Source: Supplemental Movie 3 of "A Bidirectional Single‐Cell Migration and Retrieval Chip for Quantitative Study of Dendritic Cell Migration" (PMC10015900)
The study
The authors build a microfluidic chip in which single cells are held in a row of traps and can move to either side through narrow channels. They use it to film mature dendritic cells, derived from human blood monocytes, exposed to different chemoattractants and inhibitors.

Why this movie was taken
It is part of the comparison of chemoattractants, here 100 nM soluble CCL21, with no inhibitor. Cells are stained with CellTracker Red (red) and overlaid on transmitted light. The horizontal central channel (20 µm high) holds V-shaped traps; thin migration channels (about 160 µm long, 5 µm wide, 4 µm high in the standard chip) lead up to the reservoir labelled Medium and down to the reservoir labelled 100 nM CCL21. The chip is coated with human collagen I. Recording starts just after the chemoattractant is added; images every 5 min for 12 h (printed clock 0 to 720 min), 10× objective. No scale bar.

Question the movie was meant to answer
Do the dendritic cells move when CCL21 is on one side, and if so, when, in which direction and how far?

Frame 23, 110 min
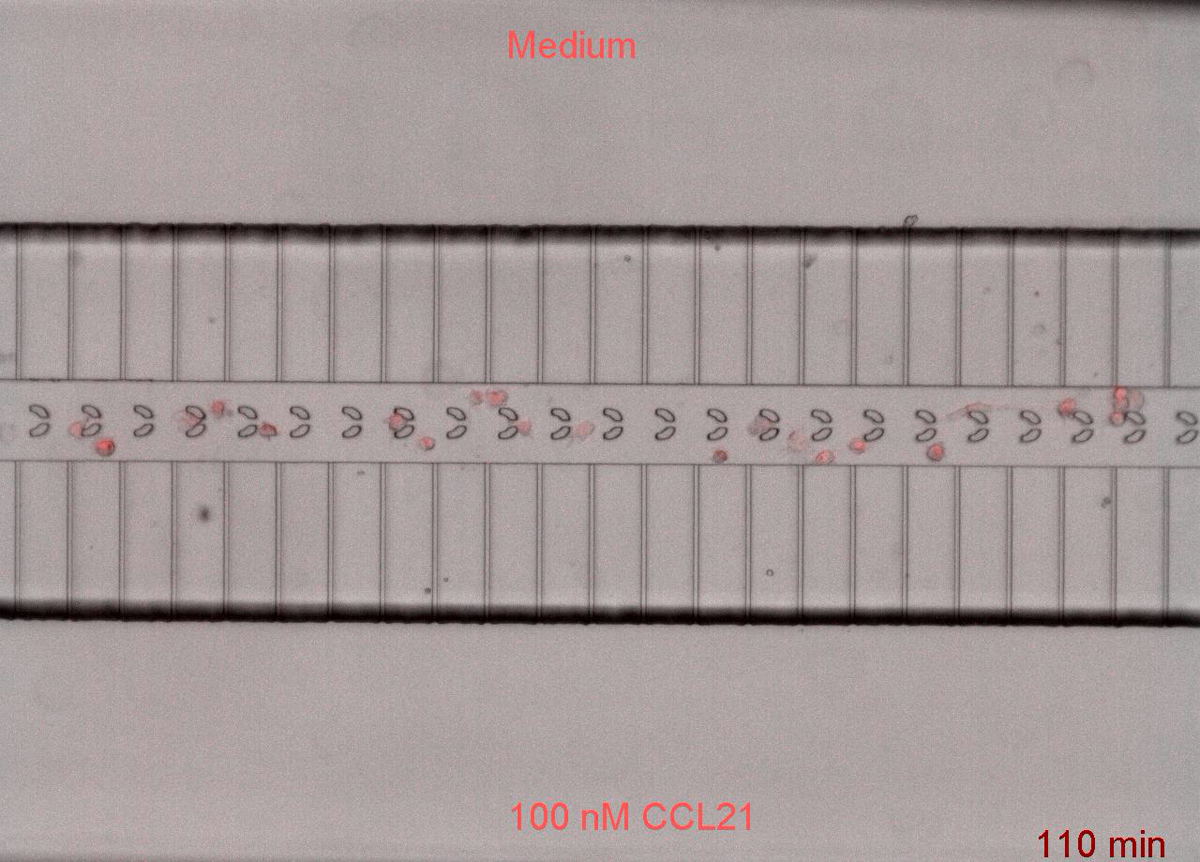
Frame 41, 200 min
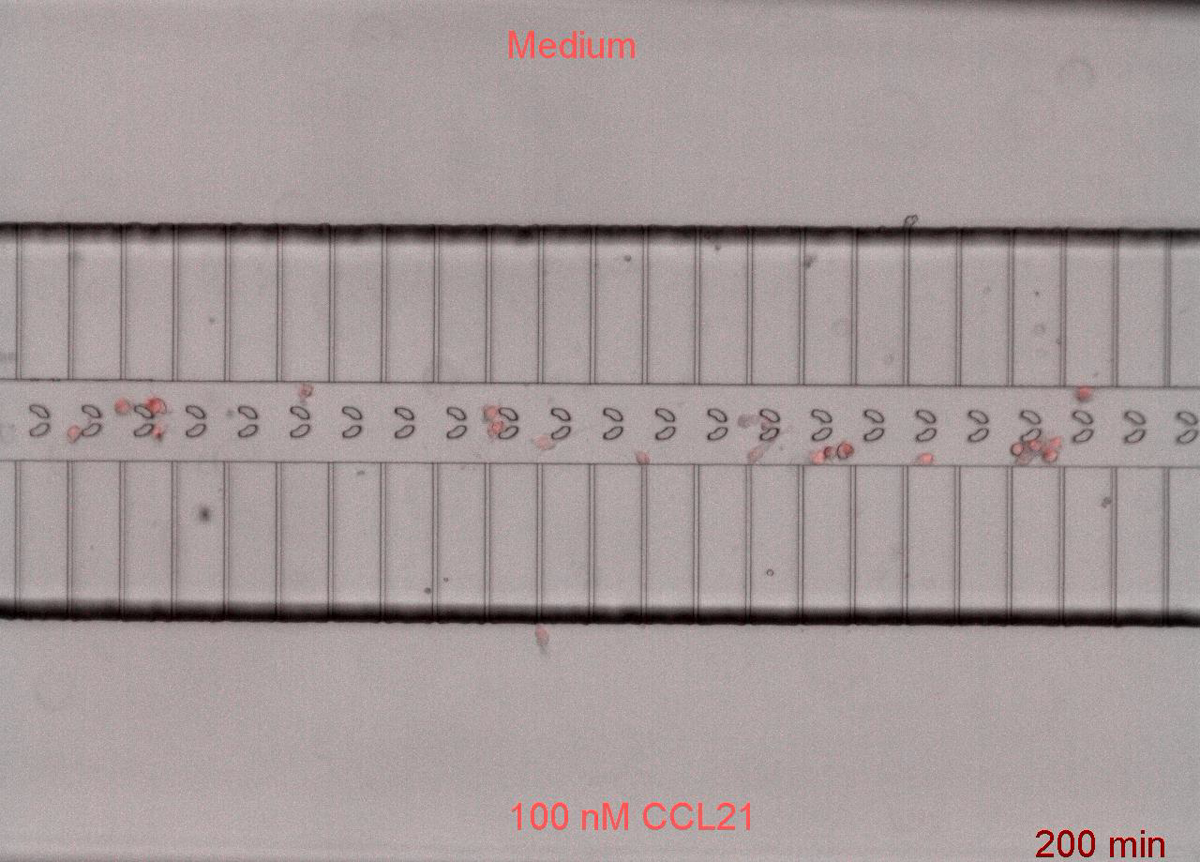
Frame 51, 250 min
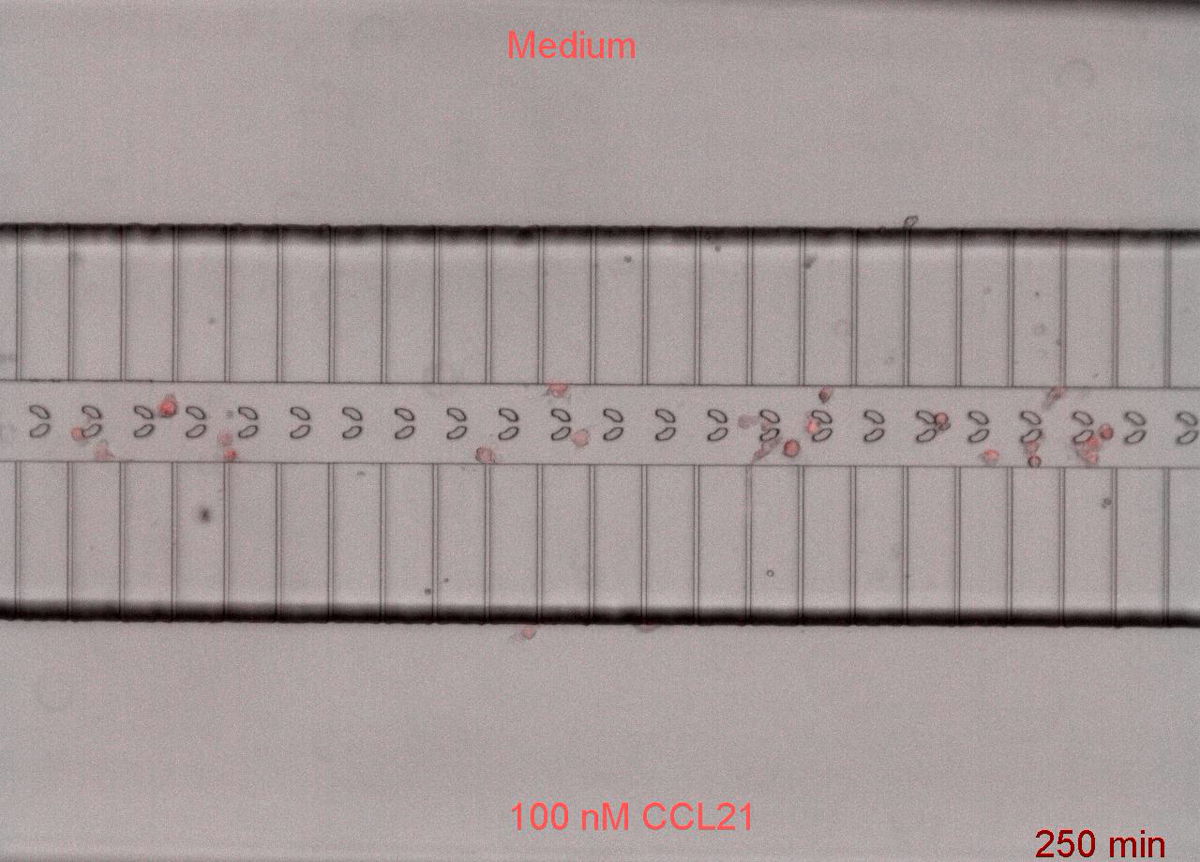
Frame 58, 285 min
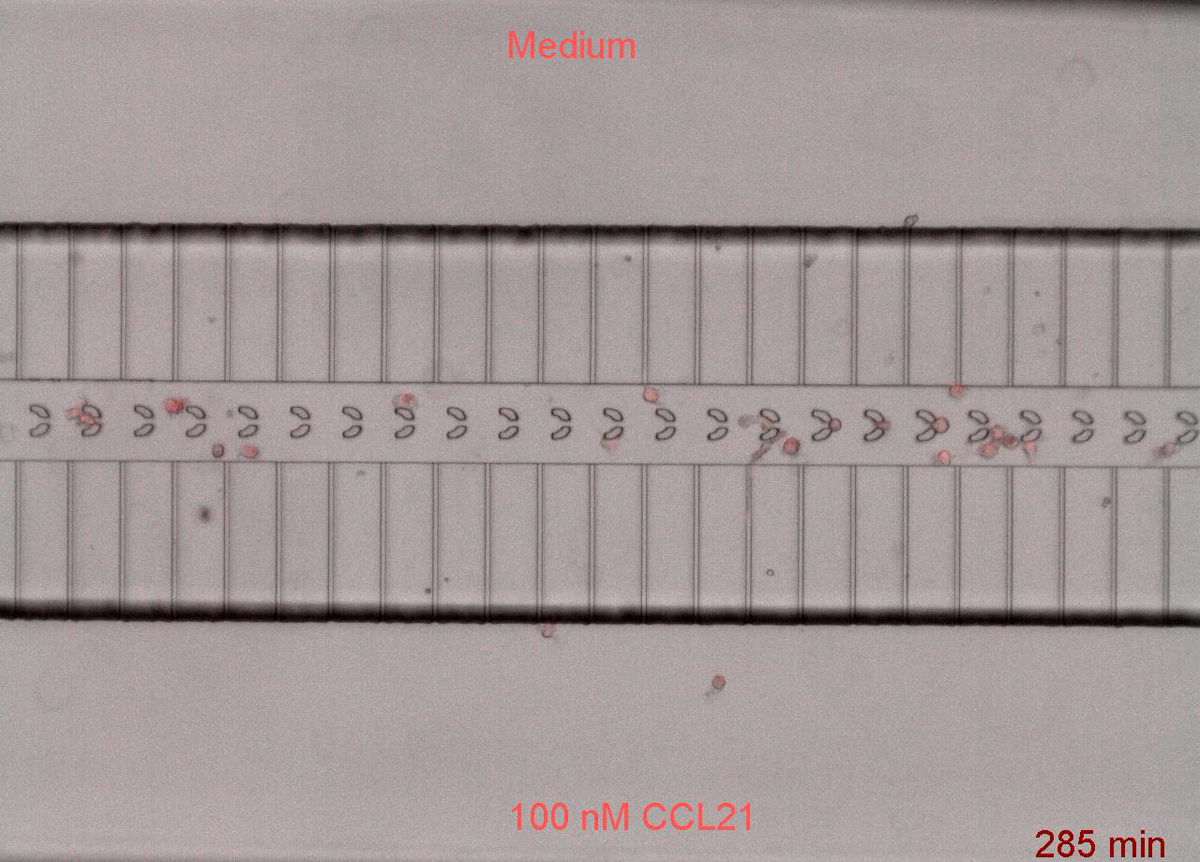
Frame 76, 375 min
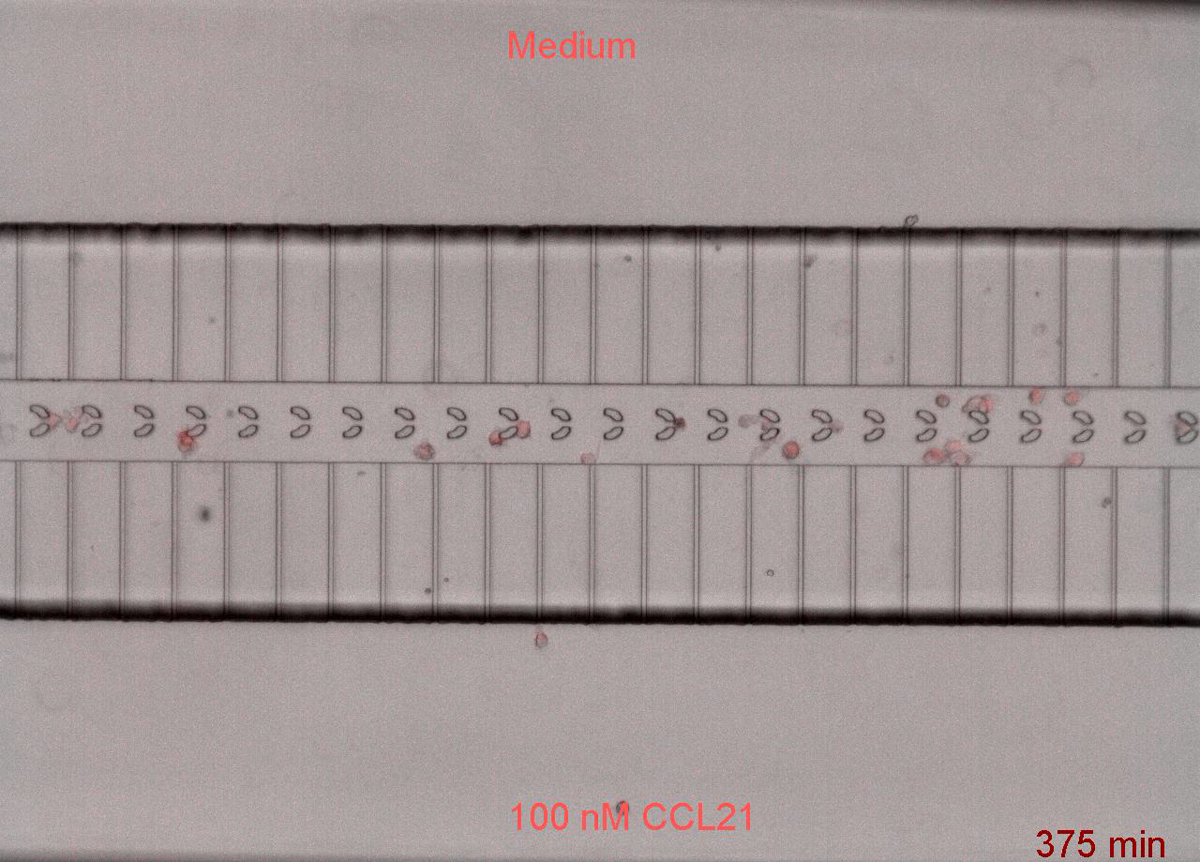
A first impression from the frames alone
All three crossings use three neighbouring channels. Seen: the first cell exits at about 170 min. The second leaves by a channel two spacings away at about 240 min. The third, at 410-450 min, uses the channel between them. About 22-23 CCL21-side channels are in view. If crossings were independent and all channels equally likely, three would fall within three consecutive channels only about 3% of the time. This pattern was noticed after the fact, so that figure is only a guide. Cells elsewhere probe channels to 70-100 µm, so other channels are open to processes, yet no body passes. Inference: these channels may be slightly wider or have a better local gradient. Alternatively, the first cell, which stays at its exit until after the third crosses, may release a signal or leave a trail that recruits later cells. The notes score the crossings but do not mention this clustering.

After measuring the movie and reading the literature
Three neighbouring exits, used by three neighbouring cells
The only three dendritic cells (3 of 3) seen to cross towards CCL21 in one movie used three adjacent channels, but by eye-tracking all three were already side by side before any had left, so no special channel or recruiting signal is needed, although neither was tested directly.

What could not be tested comes first: there is no second CCL21 movie, no blocking or cell-removal test, and no measure of channel height or of CCL21 itself. Any cause is inferred from three cells in one field.

The first reader's observation is right. Of 23 CCL21-side channels, kymographs show complete passages in exactly three, numbers 11 (exit about 170 min), 13 (about 245 min) and 12 (about 440-450 min), and none on the medium side (frames). The first cell is still at its exit when the others emerge, so these are three cells. Failed probes in channels 9, 15, 16 and 19 show that other channels can be entered.

The offered explanations are not supported. First, recruitment by the cell that had crossed. At 125 min, before any exit, 3 of 3 future crossers lie within one channel pitch. The second is at the mouth of channel 13 by 145 min, 25 min before the first reaches its exit. The third is a pale cell near channels 11-12 in the frames viewed from 115 to 380 min, with a similar cell there earlier. They were residents, not recruits. Tracking was by eye, with a few frames skipped.

Second, wider channels. Channels 11-13 rank 1, 3 and 6 of 23 in fitted width, which favours the idea. But the unused medium-side channels at the same position rank 6, 1 and 2, and most rows of other movies show the same mid-field hump, though two do not clearly. Width mostly follows image position; a difference near 0.1 px stays possible.

Third, statistics. The 3% is reproduced (3.3%) and becomes 4-6% when weighted by where cells were. It assumes scattered crossers, which these were not. From their positions at 125 min, an assumed scatter of one to two channels yields such a cluster in 74-33% of runs.

Two measurements go against my reading. Mouths 15, 16 and 18-21 had more cells near the wall and no crossing. CXCL12 has a weak excess of adjacent crossed channels (6 against 3.9, P=0.08), although adjacent crossings were not closer in time (P=0.45). C5a has one crossing per side and little power; CCL19 is too saturated to test.

The source paper, as far as read, gives percentages and timings but no channel positions. It is the only paper opened; searches listed no report of such clustering. The pattern is there; as evidence of a non-random process it does not hold.

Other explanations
(1) Channels 11-13 wider or easier (about 10%). FOR: a crude estimate put them at 4.9-5.0 px, at or near the top, and a two-line fit still ranks them 1, 3 and 6 of 23. AGAINST: the widths form a smooth hump over mid-field; the unused medium-side channels at the same x rank 6, 1 and 2; 4 of 6 rows in other movies also read wide in mid-field, while the CCL19 and CXCL12 upper rows do not clearly (ranks 9, 13, 10 and 11, 5, 13, with cells or debris spoiling fits). So width is not shown, and a real difference near 0.1 px cannot be excluded. (2) Steeper local gradient (about 3%): dextran images show no obvious channel differences (Fig. 1g, Fig. S3), but these are other fields and not CCL21. (3) Recruitment or trail from the first cell (about 4%). AGAINST: cell 2 was at its mouth before cell 1 exited; cell 3 was already resident; no two cells used the same channel; CXCL12 shows no time coupling. Not directly tested. (4) Artefact or one cell counted twice (under 2%): excluded by simultaneous views.

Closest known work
Only paper opened: PMC10015900 (source); same assay and counts, but no channel map. What is left as new is only the channel positions of 3 cells, which I do not count as a finding. From search listings only, not opened: PMC8167169 (BLT1-high and -low DC subsets, LTB4 and CCL21), PMC5145889 (human mature DCs: CCL19 more potent than CCL21), PMC9395945 (DC persistence in stable microfluidic gradients), PMC9878562 (LTB4 cell-to-cell help in lymphoma cells migrating to CXCL12). None of the listings describes neighbouring-channel clustering.

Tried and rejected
Missed crossings: kymographs of 46 channels found none. Wider channels: favoured by the crude widths, weakened by medium-side channels and most rows of other movies, not fully excluded. Time-coupled recruitment: not found in CXCL12 (small sample, times by eye). The first kymograph script failed on memory, rerun as a check. Median-subtracted kymographs are unreliable where cells occupy a channel for long (CCL19), so that movie was not used as a test.

